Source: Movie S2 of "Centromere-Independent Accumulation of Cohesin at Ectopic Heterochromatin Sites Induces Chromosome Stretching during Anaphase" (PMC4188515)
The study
The authors use Drosophila melanogaster strains with rearranged chromosomes, in which blocks of pericentric-type heterochromatin lie away from the centromere, to study the cohesin complex and chromosome segregation in larval brain neuroblasts.

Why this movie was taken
To follow cohesin in living neuroblasts of two strains through part of the cell cycle. Left panel: wild-type. Right panel: C(2)EN, a compound second chromosome with arms twice the normal length, in which the homologous arms share one centromere and Y-chromosome heterochromatin is placed far from it. Both express Rad21-EGFP (kleisin subunit of cohesin, tubulin promoter), shown in greyscale; brighter means more tagged cohesin. DNA and centromeres are not shown in a separate channel. Other cells of the brain tissue, also expressing the marker, surround the neuroblasts. Probably intact larval brains on a spinning disk confocal with a 60x oil objective, as for the matching figure. 16 frames; no clock or scale bar is seen in the frames supplied, and the frame interval is not stated.

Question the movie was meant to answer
Where is Rad21-EGFP in the neuroblasts over time, and does its distribution differ between the two strains?

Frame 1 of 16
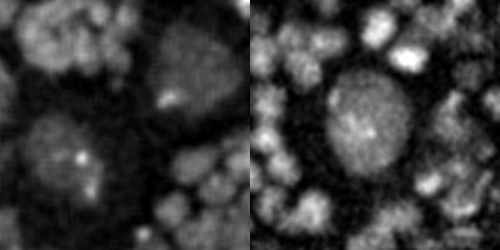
Cohesin is a ring that holds sister chromatids together from replication until anaphase, and Rad21 is the subunit that closes it. In other work on animal cells, most cohesin leaves the chromosome arms during prophase, while a protected pool stays at pericentric heterochromatin until separase cuts Rad21 at anaphase onset. C(2)EN separates two things that normally coincide, because it carries Y heterochromatin far out on its double-length arms. The movie can therefore test whether cohesin persists only near centromeres or also where heterochromatin has been moved.

At the start, the large neuroblasts, two in wild-type and one in C(2)EN, appear to be in interphase or very early prophase: Rad21-EGFP fills a broad, rounded nuclear territory, the surrounding cytoplasm is dark, and no condensed chromosomes stand out. Within each nucleus a few foci exceed the diffuse pool, so cohesin is already locally concentrated, probably on clustered heterochromatin. The C(2)EN nucleus has a central focus with a hazier patch beside it and another spot at its edge, but without a DNA or centromere marker none can be called ectopic. The smaller, often brighter nuclei around them are probably ganglion mother cells and neurons, whose compact nuclei concentrate the protein. Brightness should not be compared between panels, since display scaling may differ.

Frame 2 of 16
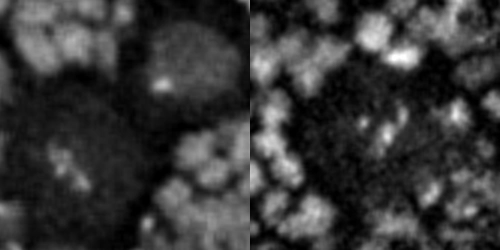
The dividing neuroblast in each strain has entered mitosis, and Rad21-EGFP has gone from filling the nucleus to marking only a small chromosome-bound pool. In the lower wild-type cell and the C(2)EN cell, the broad nuclear signal has collapsed and a faint haze now spreads through the larger cell. This fits nuclear envelope breakdown releasing soluble cohesin, probably together with cohesin stripped from the arms in prophase. Bleaching is an unlikely cause, because the upper wild-type neuroblast keeps its filled nucleus and single focus and so is still before breakdown.

What remains should be the protected cohesin. In wild-type it forms one short, lumpy bar, as expected if pericentric regions are gathering toward a metaphase plate. C(2)EN has a similar elongated cluster, plus a distinct focus off to one side. That focus could be cohesin on the displaced Y heterochromatin, but a chromosome not yet aligned would look the same without a centromere marker.

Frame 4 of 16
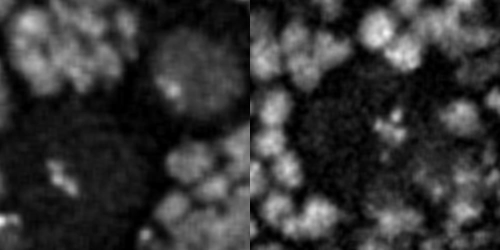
Both dividing neuroblasts are holding their sister chromatids together while the spindle positions the chromosomes: Rad21-EGFP stays on a compact chromosomal pool, with no splitting toward poles and no sudden loss, so separase has probably not yet acted. In wild-type this pool remains a short bar and becomes tighter and better defined, as expected when pericentric regions line up on a metaphase plate.

Cohesin in C(2)EN keeps changing its arrangement. The elongated cluster first opened into a cross and is now a tight group of several foci with a faint spot just outside it. The lone side focus no longer stands apart, so it either joined the group or left the focal plane. Cohesin-rich sites on long, mobile arms could produce this, but so could chromosomes still congressing or a plate tilting in a single section.

The upper wild-type neuroblast keeps its filled nucleus and peripheral focus, so it is still before envelope breakdown.

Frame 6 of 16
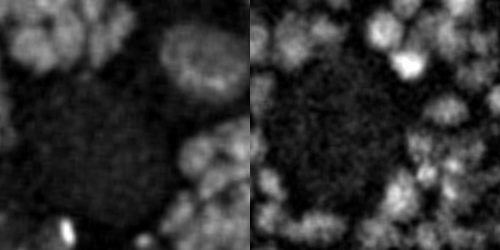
Both dividing neuroblasts have probably entered anaphase: the chromosome-bound Rad21-EGFP disappeared within a single frame step and has not returned. This is what separase would produce once the spindle checkpoint is satisfied, cutting Rad21 so that the rings open and sisters can part. Simultaneous loss of focus is possible, but the loss lasts two frames in both cells while a faint cytoplasmic haze persists. Chromatid movement itself is unseen without a DNA marker.

The C(2)EN cell keeps no detectable lagging focus. If some of its foci marked displaced heterochromatin, that cohesin was lost with the rest at this time resolution, although a weak or out-of-plane remnant could be missed.

The compact bright bar at the lower edge of the wild-type tissue probably belongs to a neighbouring cell in mitosis. The upper wild-type neuroblast remains nuclear, but its single focus has given way to broader peripheral enrichment, perhaps early chromosome condensation or a different optical section.

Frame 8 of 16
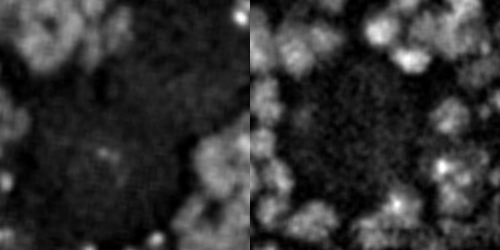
The two cells that lost their cohesin are probably rebuilding nuclei, while the upper wild-type neuroblast has entered mitosis and may already have left metaphase. In the C(2)EN cell a faint Rad21-EGFP patch appears near one side and persists for two frames. The lower wild-type neuroblast shows small, weak foci in the current frame, after three frames without any. In a DNA-labelled wild-type neuroblast of the same study, Rad21-EGFP vanishes as the chromatids part and returns as a small patch at one edge of the daughter nucleus, so re-import and loading of intact cohesin fits both cells. A new optical section could also expose such foci, and no second daughter nucleus is clear in either cell.

The upper wild-type neuroblast lost its nuclear pool within one frame, leaving a loose cluster of several bright foci in a dim cytoplasm: envelope breakdown, with cohesin retained on chromosomes not yet aligned. So wild-type also forms scattered foci at this stage, which weakens any reading of the C(2)EN foci as ectopic. That cluster is gone in the current frame, just as the bars vanished from the other two cells. Separase cleavage would do this, but the cluster was seen only once and the tissue also shifts, so a change of focus is not excluded.

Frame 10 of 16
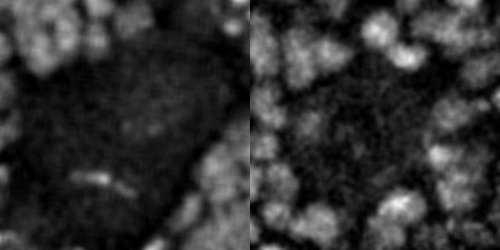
The lower wild-type neuroblast is probably loading cohesin along one side of a new nucleus: weak Rad21-EGFP foci sharpened over two frames into a long, thin, slightly bent bar. The bar resembles a metaphase plate seen edge-on. But the cell had shown no chromosome-bound cohesin for three frames before the first foci, cleaved Rad21 cannot be restored to a plate, and a second metaphase this soon is unlikely. In a DNA-labelled wild-type neuroblast of the same study, cohesin reappears after division as a row of foci at one edge of the daughter nucleus. The nuclear haze around this bar is not yet clear, so another cell's plate entering the focal plane is not excluded.

Above it, a faint rounded haze with two weak foci at its edge has appeared where the upper neuroblast lay, as expected for a daughter nucleus re-importing cohesin after the cluster vanished.

In C(2)EN, the patch at one side has persisted and brightened, which strengthens the case for a re-forming daughter nucleus. A fainter streak near the opposite side could be the sister nucleus, but it is barely above background. No bright mitotic focus has returned there.

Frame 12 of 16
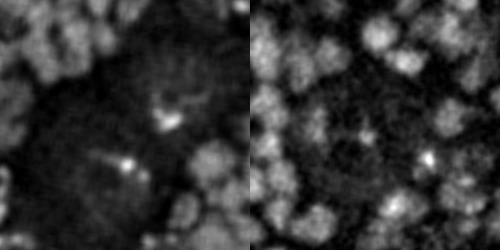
The wild-type neuroblasts are concentrating cohesin at one edge of re-forming nuclei. In the upper cell the two weak foci brightened and merged into a strong V-shaped cluster, whose fainter arms curve along a broad haze. In the lower cell the bar resolved into one bright focus, a smaller neighbour and a thin tail, and a faint haze now lies on one side of it only. This one-sided haze is what soluble Rad21-EGFP inside a nucleus would give; around a metaphase plate, with no envelope, both sides should look like cytoplasm. The edge cluster is probably pericentric heterochromatin, which anaphase carries to the pole first and which may keep that position as the nucleus swells away from it.

The C(2)EN cell keeps its side patch and gains a focus near its centre, sharper over two frames. The two lie about half the long axis of the starting nucleus apart, so both could sit in one re-forming nucleus. Wild-type cohesin gathers at one edge, so a second site is a candidate for displaced heterochromatin. A sister nucleus or another cell remains possible, because no nuclear haze joining the two sites is resolved and there is no DNA marker.

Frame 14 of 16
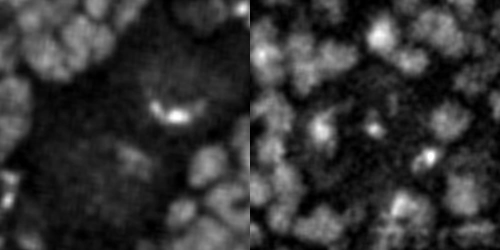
The upper wild-type neuroblast is spreading its reloaded cohesin along the edge of its new nucleus: the V-shaped cluster has flattened step by step into a shallow crescent, brightest in the middle, with the dim nuclear haze on its inner side only. A metaphase plate can also curve, but would not border a haze on one side. The haze stays weak, which does not argue against a nucleus: in a DNA-labelled wild-type neuroblast of the same study the nucleoplasm remains only slightly above cytoplasm long after division, while the edge cluster is bright. Most of the visible cohesin is thus bound at one site, probably clustered pericentric heterochromatin.

In the lower wild-type cell the foci and thin tail dimmed and blurred into one faint, broad patch while its haze persisted. The nucleus turning or slipping slightly out of focus explains this best, since a cell already past anaphase has no reason to cleave its cohesin again.

In C(2)EN, the side patch has brightened over both steps, as expected if loading continues. The central focus dimmed and then returned. Patch and focus move together and keep the same spacing while the neighbouring cells move less, which suggests they belong to one nucleus, or at least one cell. The focus still cannot be assigned to displaced heterochromatin.

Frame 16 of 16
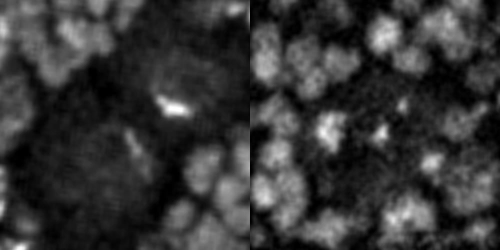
Both wild-type neuroblasts keep cohesin gathered at one edge of an interphase-like nucleus. In the upper cell the crescent has tightened into a compact bar, and in the lower cell the faint patch has sharpened into a thin, straight line. Each bar borders a broad haze on one side only, the arrangement seen with a DNA marker in a wild-type neuroblast of the same study after division, so metaphase plates are unlikely. The lower line's quick return also fits a change of focus better than new loading. The last wild-type picture repeats the one before, so how long this lasts is unknown.

In C(2)EN, the side patch widens and turns lumpy, the central focus persists, and a faint streak beyond it has tightened into a second small focus. The patch and central focus again shift together, further than most neighbours, at unchanged spacing, and all three sites span less than the long axis of the starting nucleus. They probably lie in one nucleus. Cohesin thus occupies several separate sites where each wild-type nucleus shows one, as expected if displaced heterochromatin also loads it. With one C(2)EN cell, one focal plane and no DNA or centromere marker, a sister nucleus or a fragmented cluster cannot be excluded. No anaphase is seen at the end.

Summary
Cohesin rings hold sister chromatids together until separase cuts Rad21. In frame 1, Rad21-EGFP fills the neuroblast nuclei in both strains, with a few foci that are probably heterochromatin. By frame 2, one neuroblast in each strain has lost this nuclear pool, consistent with envelope breakdown, and keeps a small chromosome-bound remnant. Through frame 4 the wild-type remnant stays one short bar, while C(2)EN cohesin rearranges into a tight group of several foci. Between frames 4 and 5 both remnants vanish, as separase cleavage would produce. Cohesin then returns: as a side patch in C(2)EN (frames 7–8), and as foci in the lower wild-type cell (frame 8). The upper wild-type neuroblast repeats the sequence, with scattered foci in frame 7, none in frame 8 and edge foci from frame 10. The late wild-type bars and crescents each border a dim haze on one side, so they are probably cohesin reloaded at one edge of a new nucleus, not metaphase plates. In C(2)EN the patch is joined by two further foci by frame 16. Frame intervals are unknown, and the last wild-type frame repeats the one before.

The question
Partly. In both strains Rad21-EGFP is nuclear before mitosis (frame 1), restricted to a few chromosomal sites after envelope breakdown (frames 2–4), undetectable on chromosomes in frames 5–6, and then regained, probably in new nuclei. The distribution appears to differ at two stages. Before anaphase, wild-type cohesin forms one bar in frame 4, whereas C(2)EN has an elongated cluster with a separate focus in frame 2 and several foci in frame 4. After division, each wild-type cell shows one edge cluster, whereas C(2)EN shows a patch and separate foci (frames 12–16). This is the pattern expected if displaced heterochromatin also binds cohesin. The movie alone does not prove it: no DNA or centromere marker identifies the foci, only one C(2)EN neuroblast is followed, focus shifts, and wild-type also shows scattered foci just after breakdown (frame 7).

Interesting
First, C(2)EN cohesin disappears with no visible lagging focus, after three frames on condensed chromosomes, as in the lower wild-type cell. Separase may therefore clear any displaced cohesin as efficiently as pericentric cohesin, or a weak remnant may escape detection. Confidence is low, and the two panels need not share a frame interval; fast z-stacks with labelled histone and centromeres would test it. Cutting TEV-cleavable Rad21, which separates sisters prematurely [PMC2258333], would show whether distal cohesion resists separation.

Second, wild-type neuroblasts concentrate cohesin at one edge of the nucleus both before mitosis (upper cell, frames 1–4) and after it (frames 11–16). Anaphase may leave pericentric heterochromatin facing the pole, and the cluster may stay there through interphase. Neuroblasts keep one centrosome anchored near a specific cortical region in interphase [PMC1971134], so the cluster may face it. The edge position is clear, its cause a guess; imaging HP1, CENP-A (Cid) and a centrosome marker together would test it.

Third, the C(2)EN patch and its central focus shift together at constant spacing while most neighbouring cells move less (frames 12–16), and with the second focus they span less than the starting nucleus. One nucleus may thus load cohesin at its pericentric edge and again at heterochromatin carried far from the centromeres. Confidence is low to moderate, because the nuclear outline is not resolved and a sister nucleus could move with the cell; a histone marker with a Y-heterochromatin probe would decide.

